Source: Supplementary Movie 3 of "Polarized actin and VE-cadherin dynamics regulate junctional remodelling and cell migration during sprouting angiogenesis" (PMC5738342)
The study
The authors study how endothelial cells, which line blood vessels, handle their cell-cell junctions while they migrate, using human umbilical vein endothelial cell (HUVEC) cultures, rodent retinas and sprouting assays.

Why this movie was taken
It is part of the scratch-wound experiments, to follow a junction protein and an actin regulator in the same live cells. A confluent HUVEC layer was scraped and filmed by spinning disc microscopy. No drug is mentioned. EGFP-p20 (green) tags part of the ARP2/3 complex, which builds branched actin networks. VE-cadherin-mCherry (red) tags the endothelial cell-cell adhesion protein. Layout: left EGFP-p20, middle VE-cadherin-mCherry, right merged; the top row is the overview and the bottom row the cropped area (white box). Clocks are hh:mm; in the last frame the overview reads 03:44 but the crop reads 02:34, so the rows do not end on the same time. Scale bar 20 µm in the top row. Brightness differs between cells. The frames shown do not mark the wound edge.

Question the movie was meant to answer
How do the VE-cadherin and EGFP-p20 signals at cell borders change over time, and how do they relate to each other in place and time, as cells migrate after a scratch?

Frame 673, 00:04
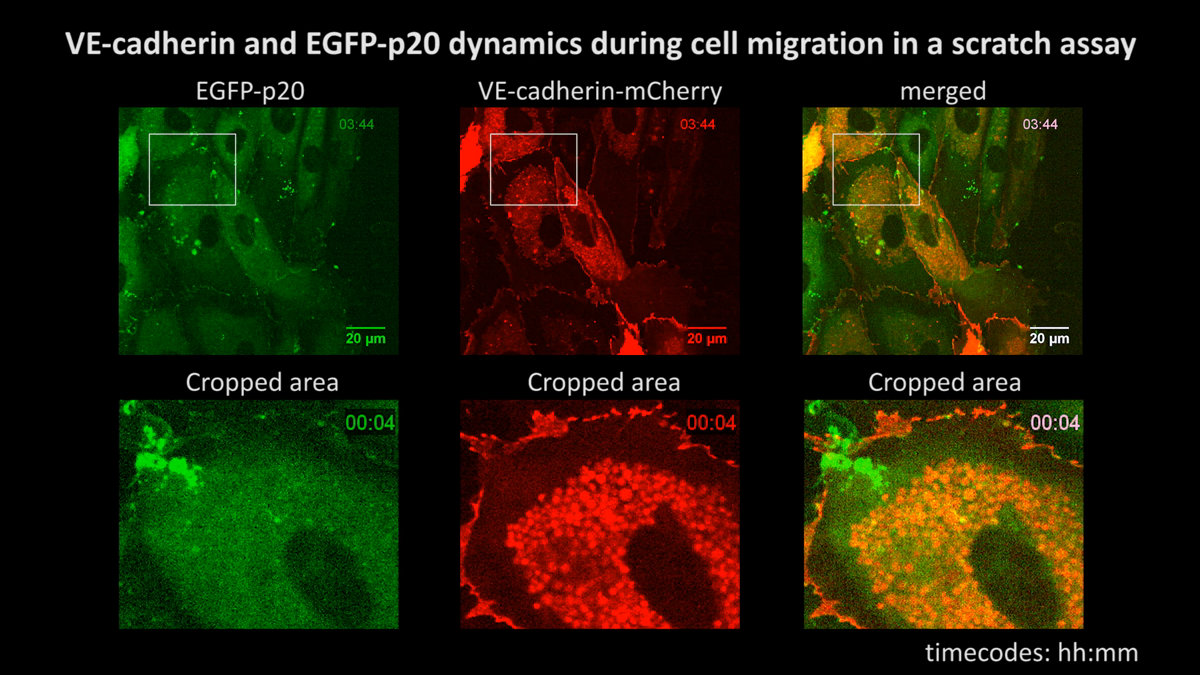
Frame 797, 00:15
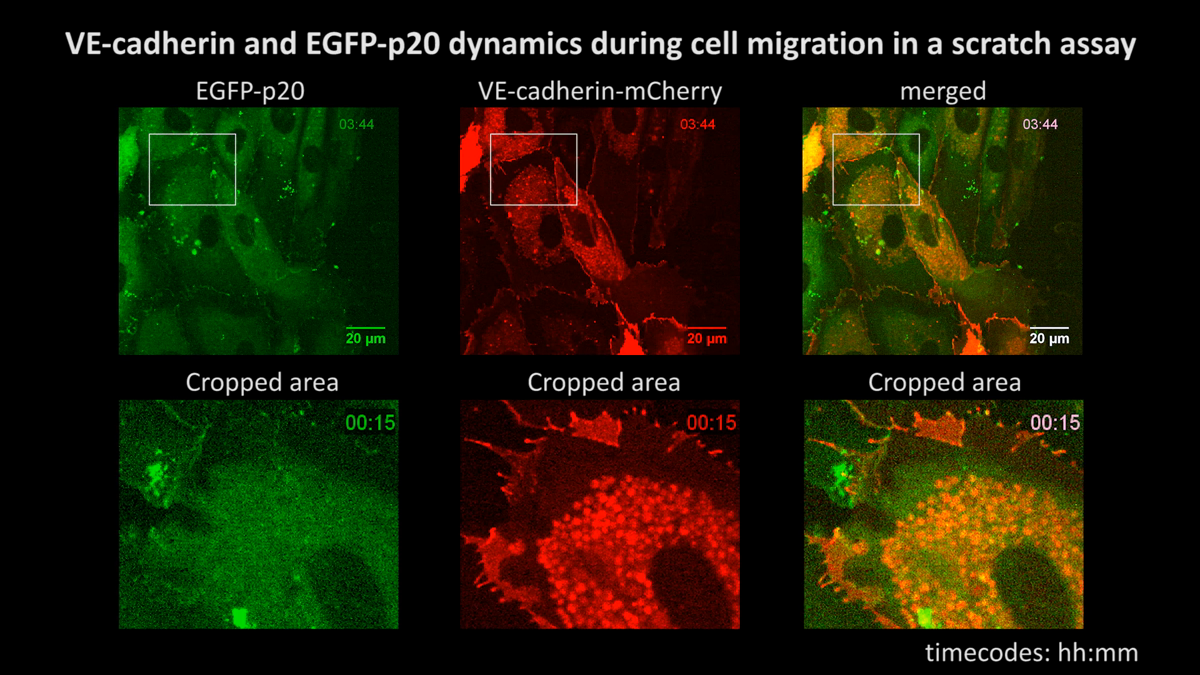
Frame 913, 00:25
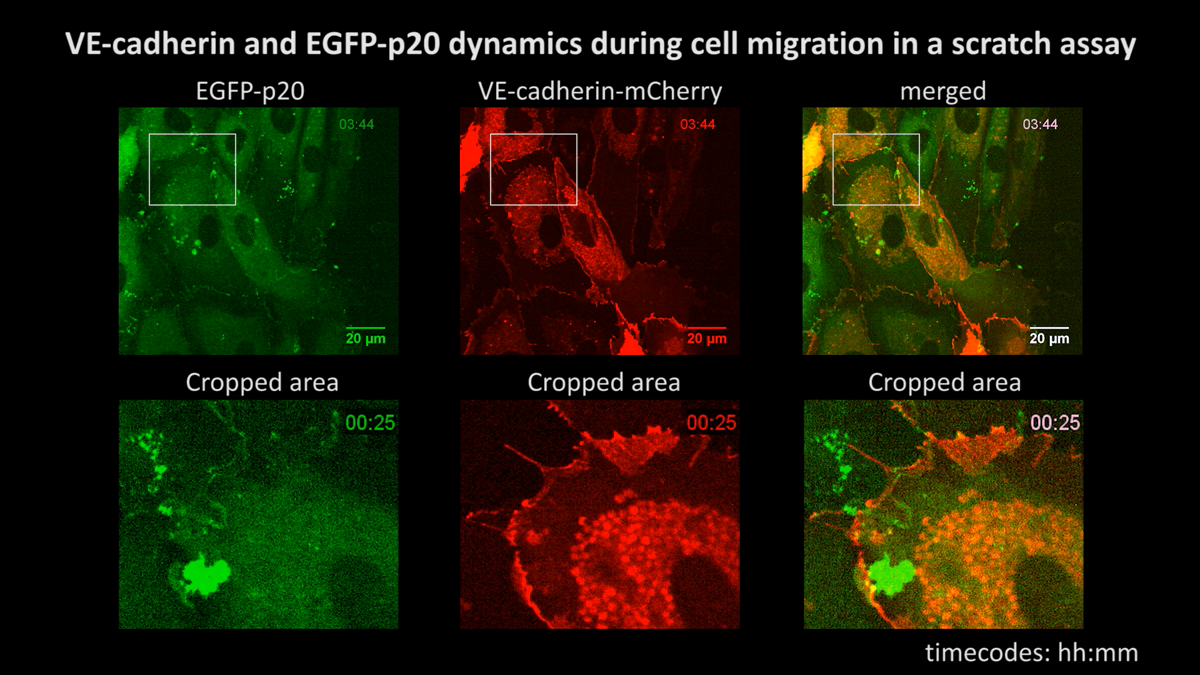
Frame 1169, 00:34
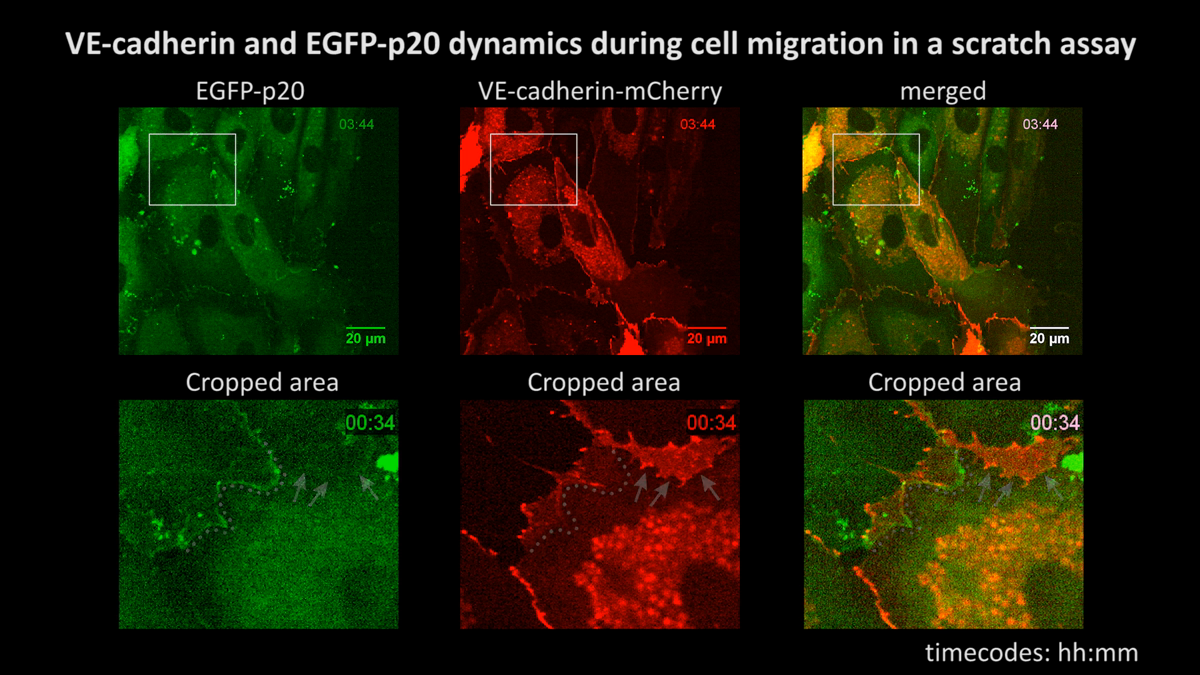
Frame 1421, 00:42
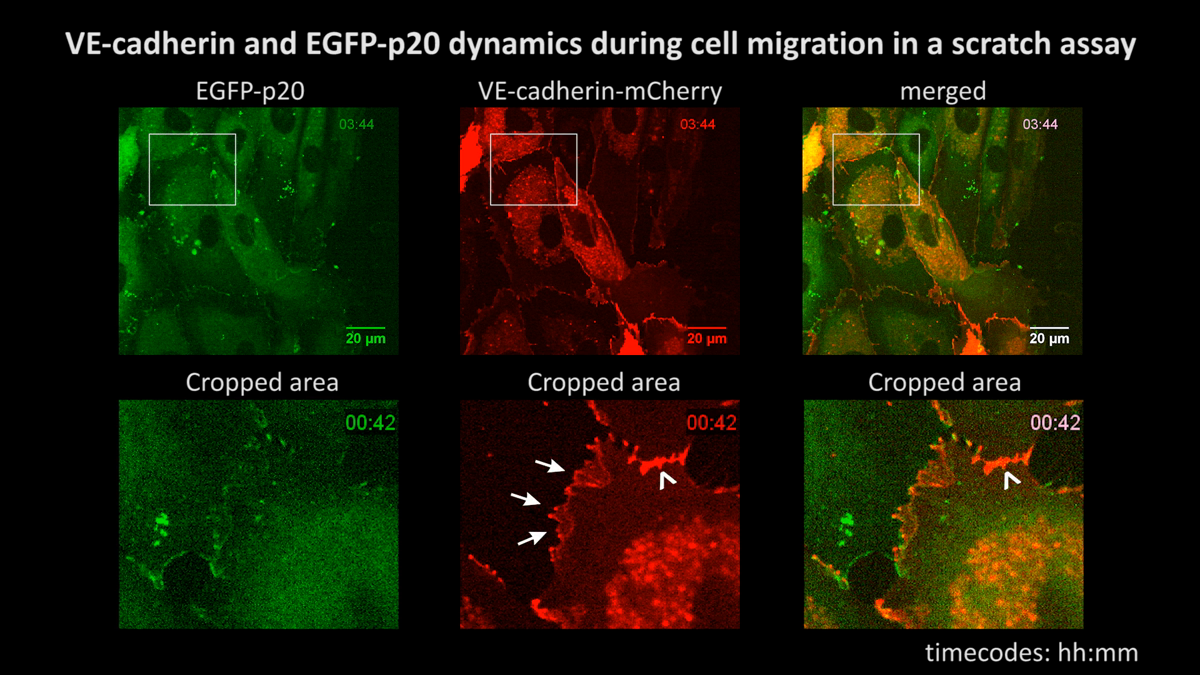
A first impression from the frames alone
One overlap grows in several ARP2/3-edged steps, then collapses in a single longer phase. Seen: p20 arcs at 00:06-00:07, 00:17, 00:23 and faintly 00:28-00:29 accompany growth of the same plaque from about 29 µm² to nearly 80 µm², with a partial loss (67 to 50 µm²) between two of them. After the last arc it collapses over about 5 min. Known: single junction-associated lamellipodia lasting minutes are described. Inference: retained adhesion may let successive protrusions ratchet upward until tension or size triggers collapse, like a relaxation oscillator, instead of each protrusion resetting the junction. Four arcs at one site are too few to establish a period.

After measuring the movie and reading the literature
One cell overlap grew stepwise, then collapsed
In one filmed blood-vessel cell border, an adhesive overlap grew in several bursts, keeping part of each gain, then shrank to a thin line in about six minutes; two other overlaps in the film rose and fell just once.

Two tests come out against a broad claim. Of three plaques I could follow through a rise and fall in this movie, only the reported one grew in steps; the other two rose and fell once, with coarse sampling or an edge cut. And whether size, tension or time triggers collapse cannot be tested here, because there is no myosin or tension marker, no inhibitor and one stepwise example.

Where two endothelial cells overlap, VE-cadherin on the facing membranes binds and shows as a bright plaque. The reported plaque rose from 23 to 36 µm² by 8 min, paused, and jumped at 17-18, 23-24, 30 and 35-36 min to 78 µm², with partial losses between (51 to 41 µm² the largest). The last peak disappears at the highest threshold, when the plaque is thin and touches a neighbour. It then shrank to 14 µm² in six minutes. So growth with partial retention is seen, in one plaque.

The ARP2/3 link is weak. The p20 rim is clear at the 17-min jump, near a bright clump at 30, weak at 23 and absent at the last; it also peaks at 13 and 26 min without any gain. Correlation with area change is slight (rho 0.17 same minute, 0.30 next minute, uncorrected). Integrated cadherin is flat after about 27 min, so later growth is mostly spreading. The plaque drifts about 20 µm, so the site is a moving junction.

A region dark in both colours is open beside the plaque by 41 min, after shrinkage began, and a p20-positive plaque forms nearby at 52-60 min. Retraction of a junction, then gap and refill, would account for this without a size limit, but the cause is inferred.

Movie 2 shows one plaque condensing with its growth unfilmed; Movies 8 and 12 carry one reporter each.

The source paper states the cycle and its iteration, citing this movie, and draws it in Fig. 10. The figures and the animation I viewed show no single plaque built by several bursts. Zebrafish junctional lamellipodia already repeat at one site with a 6 min median duration and are called a ratchet, and plaques outlasting p20 are reported with gap/JAIL cycles.

What remains is one plaque that did not reset between bursts. Many plaques at 5-10 s intervals, with and without ARP2/3 or mild myosin inhibition, are needed.

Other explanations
1. Relaxation oscillator / ratchet to a size or tension limit. The tests needed are collapse against plaque size, time since the last burst or myosin, over many plaques; they cannot be run here. The one comparison available goes against a fixed size: the collapses start from 78, about 53 and about 28 µm², with the masking limits given. The neighbouring gap is an alternative trigger. About 7%.
2. Sliding of two cells: the centroid drifts about 20 µm right, so it is not one fixed site. FOR: the last jump lacks rim p20 and added cadherin. AGAINST: strong rim with the 17-18 min jump. About 15% as main cause; likely a contributor at 35-36 min.
3. Threshold, clipping, clock-box or overlay artefact. The 17-18 and 23-24 min jumps survive all thresholds and are visible by eye; the last does not. About 8% for the step pattern as a whole.
4. Gap opening ends the plaque (compatible with the best explanation; remaining 5% as a full separate cause). FOR: dark gap at 41 min. AGAINST: shrinkage starts at 37 min, before the gap is visible in the crop.

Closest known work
Nearest: PMC6119192 (opened in passages). Zebrafish junction-based lamellipodia: F-actin and VE-cadherin with median duration 6 min, protrusions repeated at one junctional site, 'oscillating ratchet-like mechanism'. Same: repeated bursts (mine 5-7 min apart, 4 jumps), adhesion as clutch. Differs: distal junction merges with the proximal one; no several-burst plaque followed by one collapse in the passages read.
PMC12454053 (opened in passages): HUVEC with both reporters; p20 only in extension, plaque retained, then clustering; gap/JAIL cycles. Differs: TNF-alpha; multi-burst growth not in the passages read.
PMC7815704 (opened in passages): JAIL review with a single extension, plaque, retraction sequence.
PMC7411154 (opened in passages): Coronin 1B protrusion, plaque, linear junction in about 100 s.
Abu Taha 2014 was not found by search and not read.
Left as new: only that one plaque gained area over several bursts without resetting.

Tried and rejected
One-arc-one-step rule: rejected. Generality within the movie: not supported, 1 of 3. Correlation over the whole sequence (rho 0.5) discarded because the collapse drives it. Conserved cadherin: undecidable because of clipping. Tracks of a lower-left plaque (mask ran into the perinuclear vesicles) and of the left overlap (broken, threshold-dependent) failed and are not counted. Duplicate frames: new clock minutes give changed crops; long holds are annotation pauses. My first crops missed the plaque.

